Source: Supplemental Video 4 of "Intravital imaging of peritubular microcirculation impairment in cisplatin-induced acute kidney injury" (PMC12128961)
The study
The authors use video-rate laser scanning confocal microscopy through an incision in the flank of living, anaesthetised mice to film the peritubular capillaries, the small vessels around the kidney tubules, in a model of kidney injury caused by one high dose of cisplatin (20 mg/kg, intraperitoneal).

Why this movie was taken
It is part of the cellular angiography, in which red blood cells from donor mice are labelled with the dye DiD and injected into recipient male C57BL/6N mice so that single cells can be tracked. Green is FITC-dextran, marking the vessels; red is DiD-labelled red blood cells. Cell tracks are coloured by mean track velocity, from violet (0) to red (900 µm/s). There are five panels: PBS control (top left) and 24 h (top middle), 48 h (bottom left), 72 h (bottom middle) and 96 h (bottom right) after cisplatin. The groups are separate, not one animal followed over time. The clock runs from 0 to 29.933 s; acquisition was 30 frames per second. No scale bar is visible in the frames shown.

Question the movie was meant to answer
How do red blood cells move through the peritubular capillaries in control mice and at different times after cisplatin, and do their speed and paths differ between groups?

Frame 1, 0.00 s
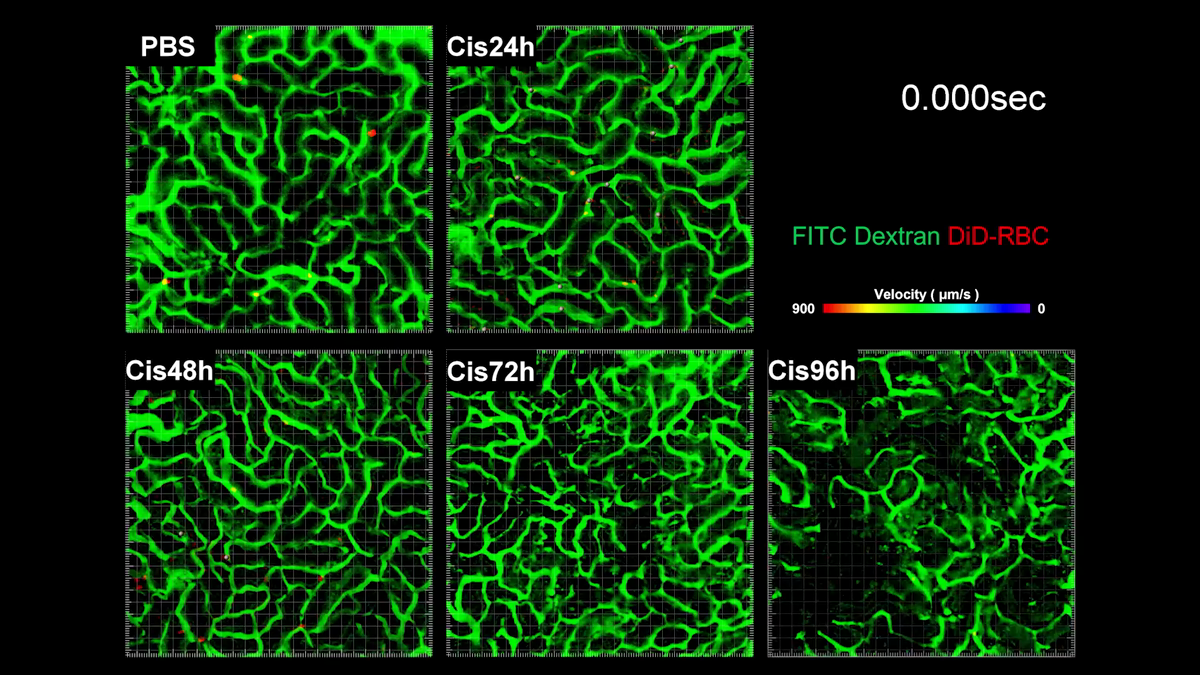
The peritubular capillaries form a mesh around the kidney tubules, which lie in the unlabelled islands between vessels. Efferent arterioles feed this mesh with blood leaving the glomeruli. It supplies oxygen to the tubule cells and carries away the water and solutes they reabsorb. Cisplatin is known to accumulate in and injure proximal tubule cells, and the experiment asks what happens to flow in the vessels beside them. FITC-dextran shows where plasma reaches, while the sparse DiD-labelled red blood cells, a small sample of all those circulating, will show how fast and by which routes cells travel.

In the PBS kidney, plasma fills a continuous, branching network. The networks at 24 and 48 h after cisplatin are also largely connected, though many vessels look thinner. At 72 h the filled segments are shorter and more broken, and at 96 h wide areas lack filled capillaries. These gaps could reflect blocked, collapsed or lost vessels, or vessels outside the focal plane. The haze between vessels at 96 h may be leaked plasma, dextran in tubules, or the injured tubules' own autofluorescence. Labelled red cells are evident in the PBS, 24 h and 48 h fields but hardly at 72 or 96 h. No tracks are drawn yet, so speed cannot be judged.

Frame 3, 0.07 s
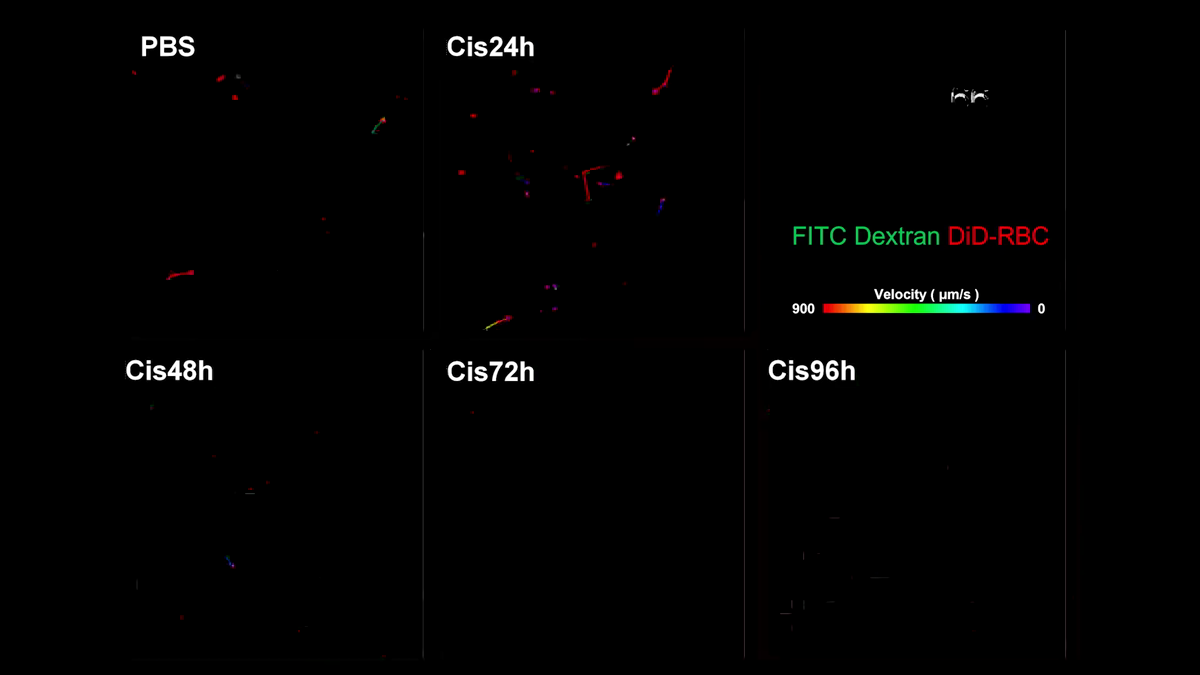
Red blood cells are moving through the peritubular capillaries in the PBS and 24 h kidneys, but their speeds cannot be read yet. Plasma has not drained from the vessels: the FITC-dextran is missing from every panel at once because this frame is incompletely rendered and shows little more than what has changed since the start. Stationary cells would be missing too, and the colours of the paths are unreliable.

The PBS field has new paths along at least two capillaries. The 24 h field has several, including a sharply bent one where a cell probably follows a capillary junction, so a number of branches there are carrying cells. Some marks at 24 h and the only clear one at 48 h may be remnants of the first image rather than slow cells.

No clear path appears at 72 or 96 h, which fits the scarcity of labelled cells there at the start. Two-thirds of a tenth of a second is too brief to call those networks unperfused.

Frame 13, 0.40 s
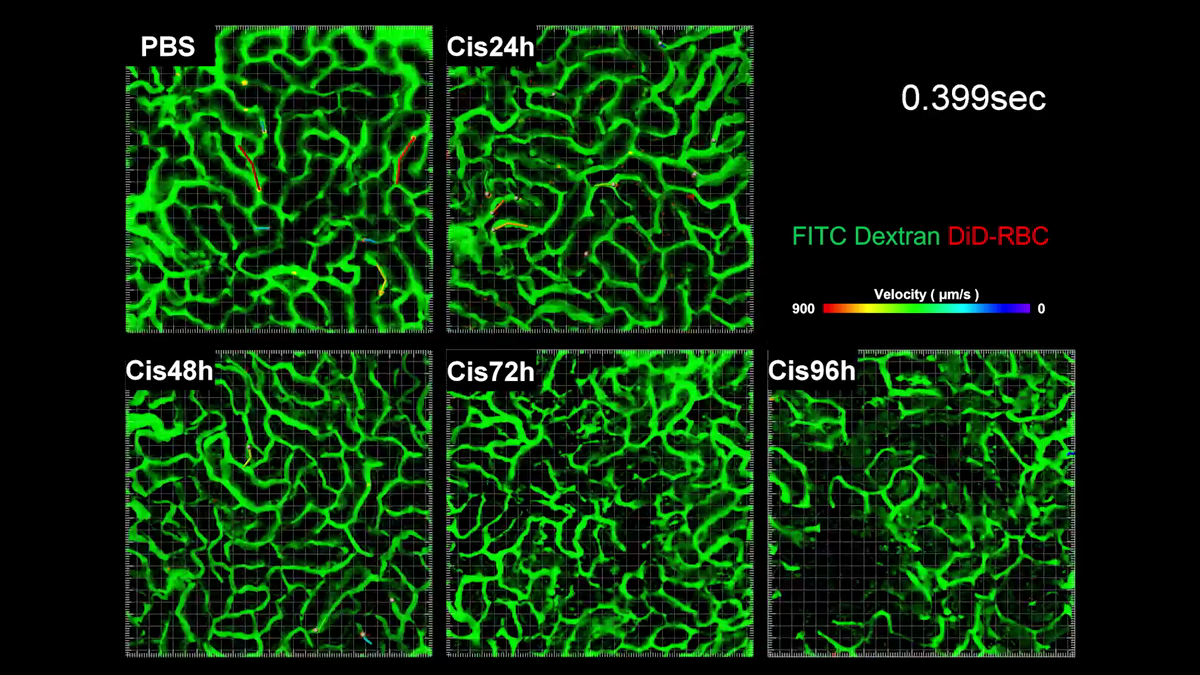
Red blood cells are crossing the PBS network quickly but unevenly. Two long paths follow capillaries at close to 900 µm/s, another runs at roughly 700, and a few short ones are nearer 250 to 300. Such a spread within one healthy field fits a branching mesh in which each segment's flow depends on its resistance and the pressure across it.

Cells also move fast at 24 h, at roughly 630 to 790 µm/s along curved capillaries around tubules. At 48 h, one cell has a mean velocity near 650 µm/s and another is slow, so some routes still carry rapid flow.

The capillaries at 72 h contain dextran but no evident tracked cell, and at 96 h there are only tiny marks at the field edges. Plasma label can remain in slow or stalled segments, so filling does not prove flow. Obstruction is possible, but too few labelled cells arriving would look the same over 0.4 s.

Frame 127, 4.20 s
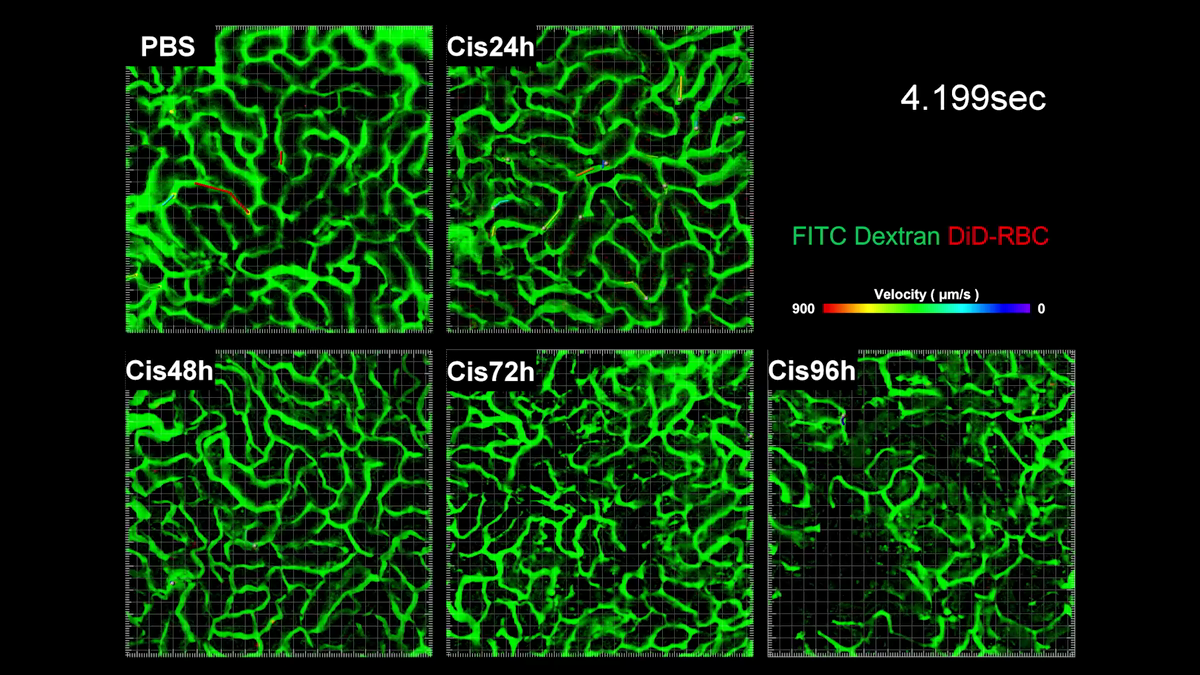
Red blood cells do enter the 72 and 96 h capillaries, but they move slowly there. At 72 h, several short paths appear one after another, with mean velocities of roughly 100 to 400 µm/s. At 96 h, slow cells appear in several separate segments, and one has now crept for about 0.7 s up a capillary beside a poorly filled area, near the bottom of the scale. These networks are therefore partly perfused, which rules out complete obstruction. Narrowed or plugged capillaries, or a weaker arteriolar supply, could each slow the cells.

PBS capillaries repeatedly carry cells near 900 µm/s, alongside slower ones. At 24 h, traffic is frequent but mixed, with fast paths close to a slow cell. At 48 h, fast and slow passages are intermittent, and no clear path is present now.

The dextran pattern shows no change at all, so it may be a still or averaged layer; the moving cells, not the filling, report flow here. Each track fades soon after its cell passes.

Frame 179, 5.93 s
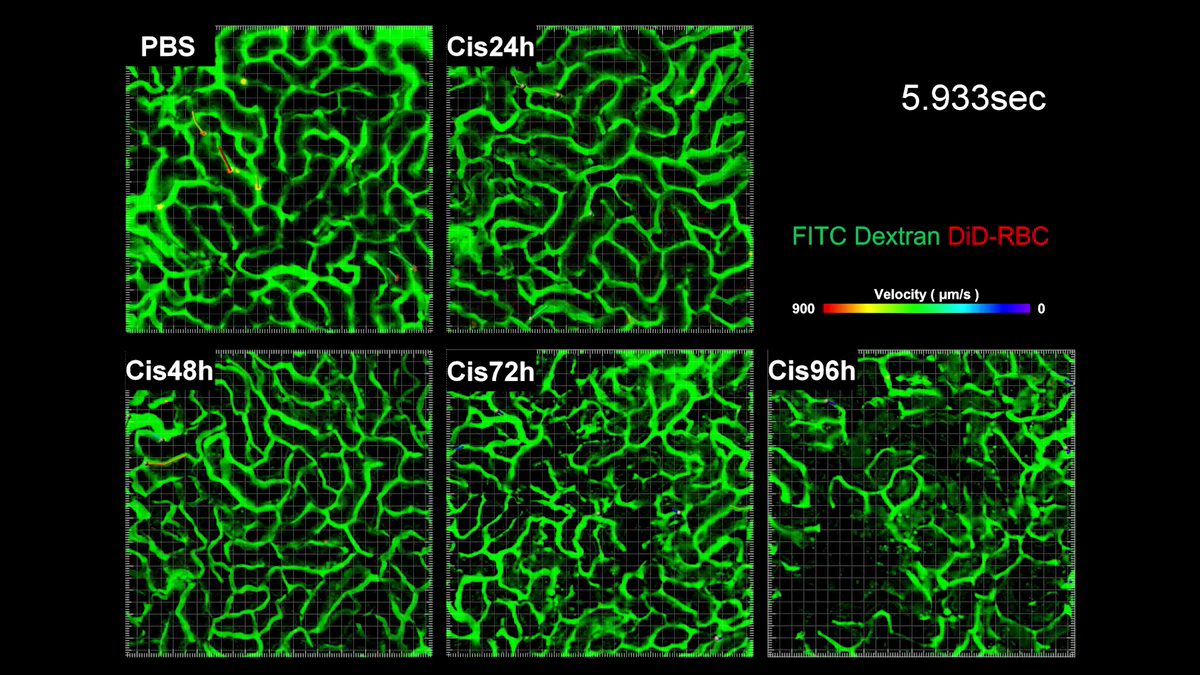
Red blood cells keep streaming through several PBS capillaries, often at about 700 to 900 µm/s. The fast paths appear in different parts of the mesh from moment to moment, and two slower cells now travel near the field's edge. Many parallel routes are therefore open, each at its own speed.

At 24 h, several quick cells crossed neighbouring capillaries about 0.3 s ago, yet almost no path is visible now. Because the labelled cells are a sparse sample, this lull probably reflects their chance arrival rather than halted blood.

Rapid transit also survives at 48 h: two fast cells passed through different capillaries in succession, the latest close to a much slower one. Slowing there is thus local, perhaps from differences in branch resistance.

The 72 h kidney is not uniformly slow. Most of its paths are short, but at about 5.8 s a cell ran along one capillary near the top of the scale while another crossed the opposite side at roughly 600 µm/s. At 96 h, the slow cell seen at 4.20 s has crept steadily up its capillary, rounded the bend and moved on along the adjoining vessel. That passage is delayed but not blocked.

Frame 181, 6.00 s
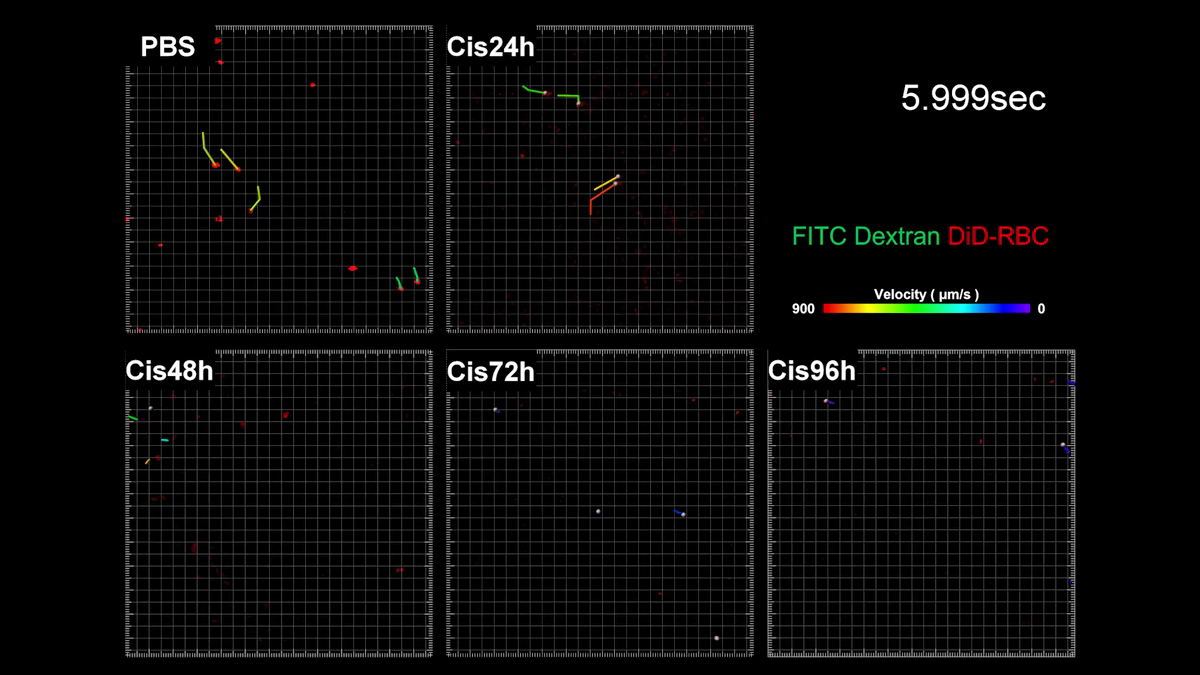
Over about 0.07 s, red blood cells in the PBS capillaries advance by several times their own length. Three now average roughly 650 to 700 µm/s, while the neighbouring pair near the edge moves at about 400. Dextran vanishes from all five groups together, so this is a display change, not emptying of the vessels.

At 24 h, four cells move together: two at about 550 µm/s and two faster ones, at roughly 770 and 860, probably following one another along the same arched capillary. This supports reading the recent lull as chance spacing between labelled cells. The fast 48 h cell leaves only a fading remnant beside short, slower paths.

The 72 and 96 h cells barely shift over the same interval. Two at 72 h are almost in place, and the tracked 96 h cells creep forward. Labelled cells are therefore present but delayed, perhaps by narrowing, plugging or low driving pressure. Brief immobility does not establish that they are trapped.

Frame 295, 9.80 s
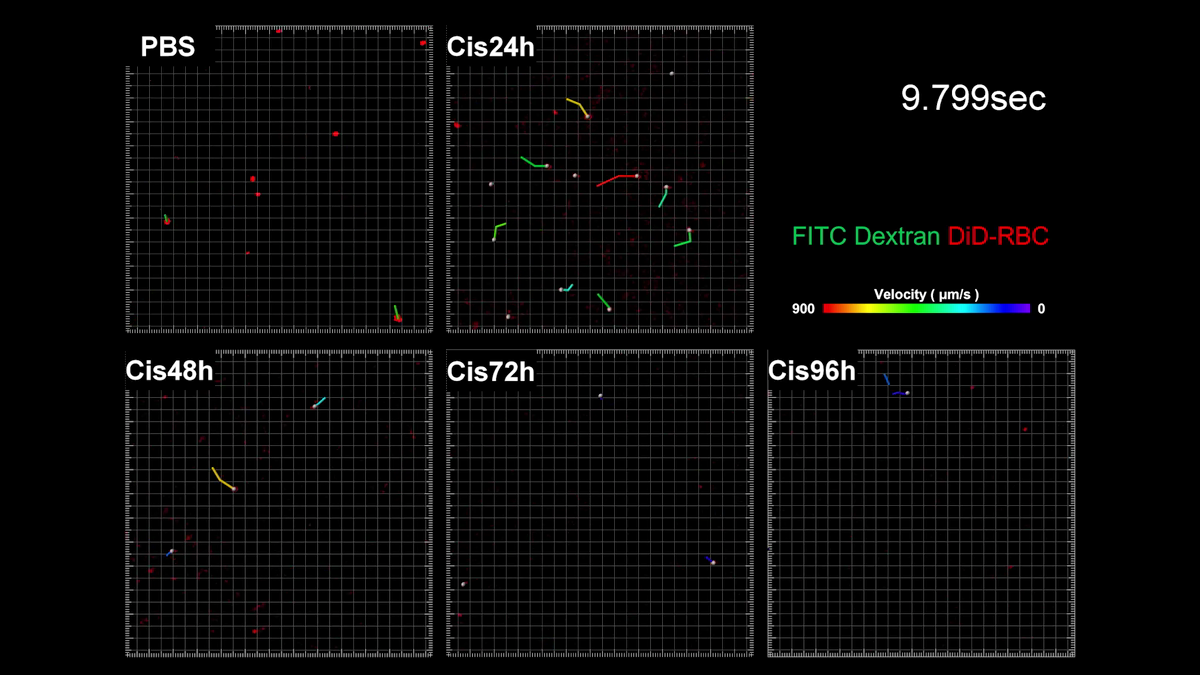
Red blood cells reach the 24 h capillaries in quick succession, and about eight are now moving through different branches. Most average roughly 300 to 550 µm/s, but one runs near 750 and another near 900. Many routes are therefore open, with uneven flow. Their number does not show greater blood flow than in PBS, because it also depends on how many labelled cells are circulating.

PBS capillaries again carried several cells near 900 µm/s, though only two short, moderate paths remain now. At 48 h, passages stay intermittent, with one cell near 750 µm/s while others are much slower.

The later kidneys carry some quicker cells too: several crossed 72 h capillaries at about 350 to 525 µm/s, and at 96 h two passages near 360 and 410 followed the same curved capillary within a second. Meanwhile the 96 h cell that had rounded the bend kept creeping along its vessel for almost 2 s more. A few preserved routes probably bypass higher-resistance segments. With dextran still hidden, vessel narrowing or plugging cannot be checked here.

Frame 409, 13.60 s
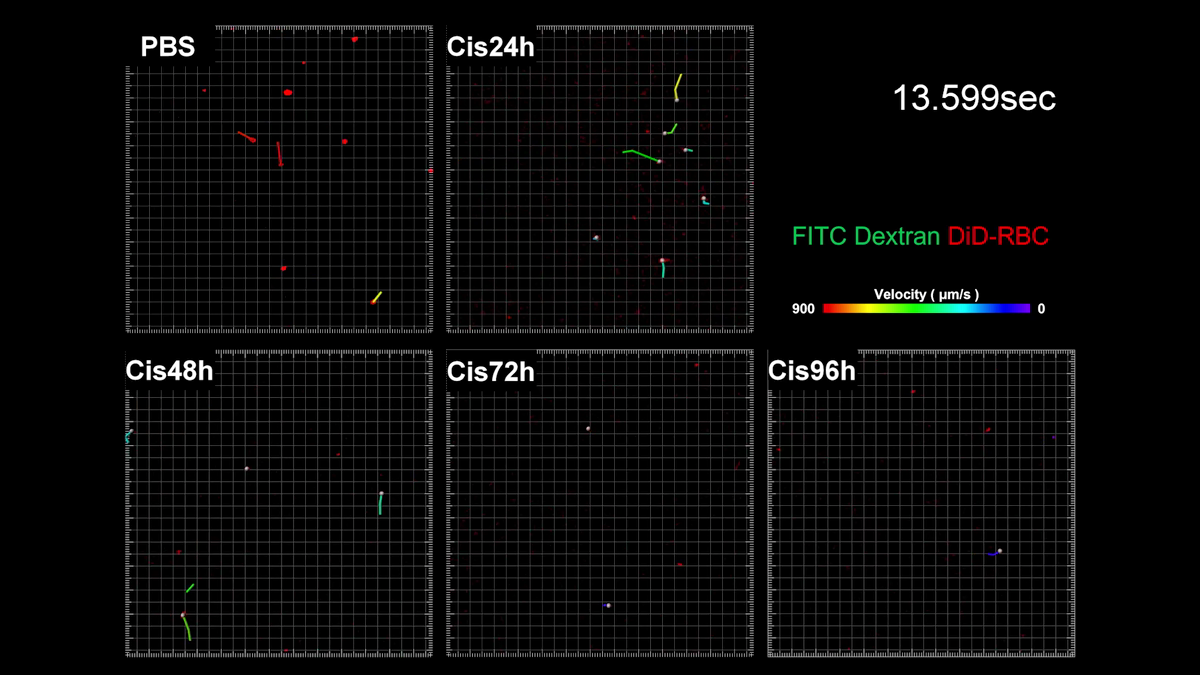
Red blood cells keep reaching the injured networks, but the 72 h kidney shows how much one route can vary. Early in this interval one cell crossed a capillary at nearly 780 µm/s. Later, several cells followed one curved capillary in succession, at roughly 560, then 480, then only about 275 µm/s. Now the few labelled cells there barely move. This supports a few preserved routes, and also suggests that flow through an open vessel fluctuates, perhaps as driving pressure changes or cells briefly plug downstream branches.

At 96 h, what appears to be one cell, seen at intervals, creeps a short way along a capillary for about 3 s, while another moves near the bottom of the scale. Such prolonged delay means slow transit rather than a momentary pause, though not a permanent block.

PBS cells still reach about 900 µm/s, with two doing so now. The 24 h network carries frequent cells at mixed speeds, and at 48 h a passage near 900 gives way to moderate ones.

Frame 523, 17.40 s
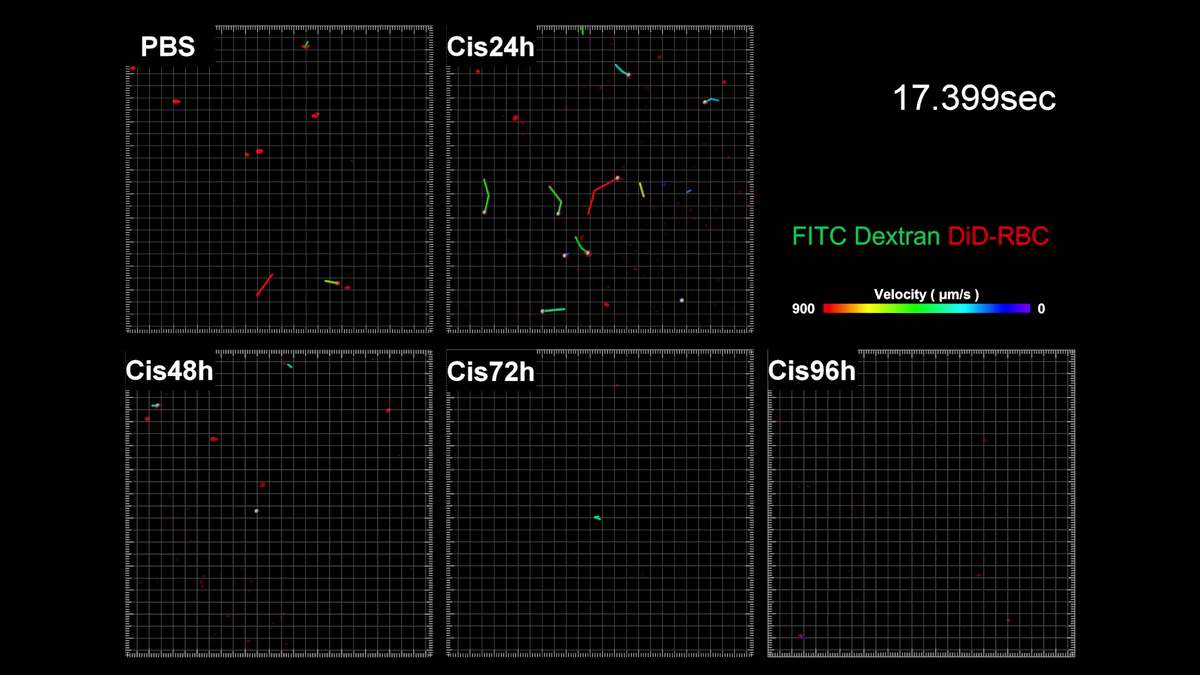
Red blood cells in the 96 h kidney are using one preserved route while stalling elsewhere. Three passages of about 330 to 370 µm/s followed the same curved capillary in the middle of the mesh. The last two were 0.7 s apart, so they came from different cells. Meanwhile, what appears to be one cell barely moved near a corner of the field for almost 2 s and is still near the bottom of the scale. A general fall in driving pressure would not by itself explain this contrast, so local resistance probably contributes.

The 72 h network is just as uneven: slow cells gave way to a lull of about 1 s, then cells crossed three separate capillaries within half a second at roughly 535 to 665 µm/s, one of them close to a much slower cell. In heart muscle, such scattered transit times are predicted to make oxygen extraction less efficient (PMC4013440).

At 24 h, dense traffic spans about 170 to 900 µm/s, and PBS cells remain fast. At 48 h, fast and moderate passages come and go.

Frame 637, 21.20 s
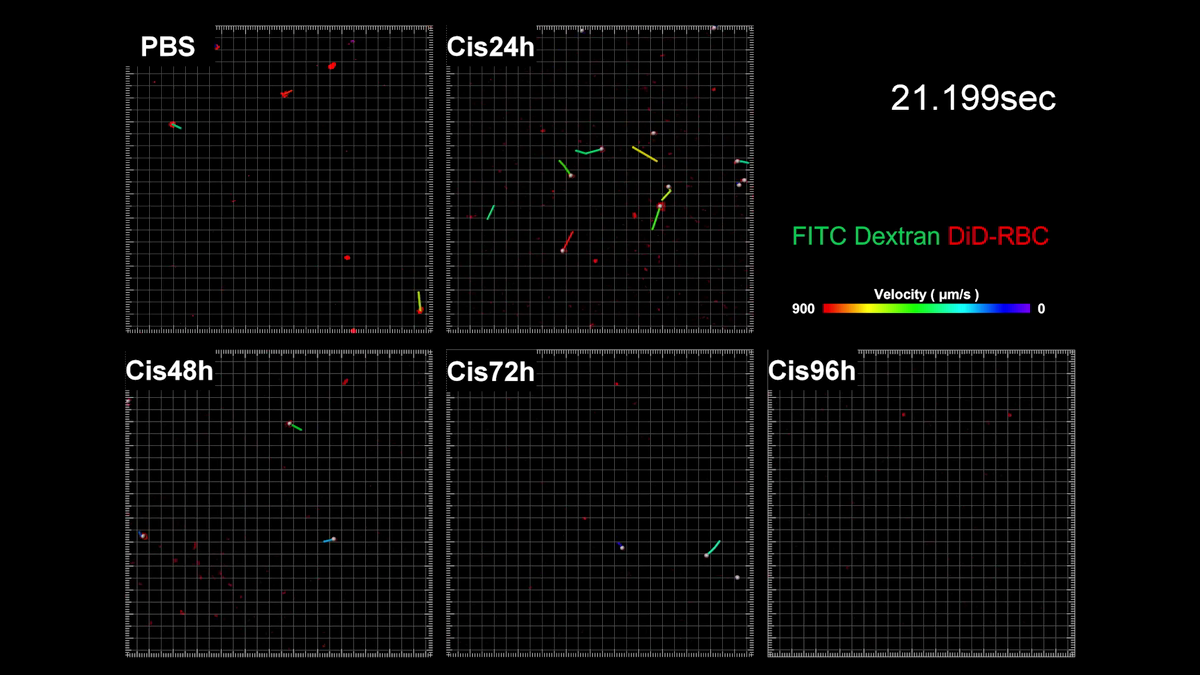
Red blood cells in the 96 h kidney are repeatedly held up in one particular segment, while another segment stays quick. Three slow passages, at about 60 to 115 µm/s, occur at almost the same place over about 2 s. At least one starts again from the upstream end, so more than one cell is probably slowed there, which suggests a local restriction such as a narrowed segment or a temporary plug. In contrast, the curved capillary in the middle of the mesh carries another cell at roughly 375 µm/s. No tracked cell remains in the field now.

At 72 h, cells ran one behind another up a curved capillary at about 360 µm/s. From the end of that fast stretch, what is probably the leading cell went on at only about 60 to 80 and is still creeping forward nearly a second later. A cell can thus slow several-fold within a single passage, perhaps at a branch or behind a plug. Elsewhere at 72 h, cells crossed at roughly 490 and 560.

The 48 h network still allowed a bent passage near 900 before slower traffic returned. At 24 h, many cells briefly averaged only 200 to 300 around 18 s while others stayed fast, then quicker paths reappeared. PBS flow varies too, with moderate cells between the fast ones.

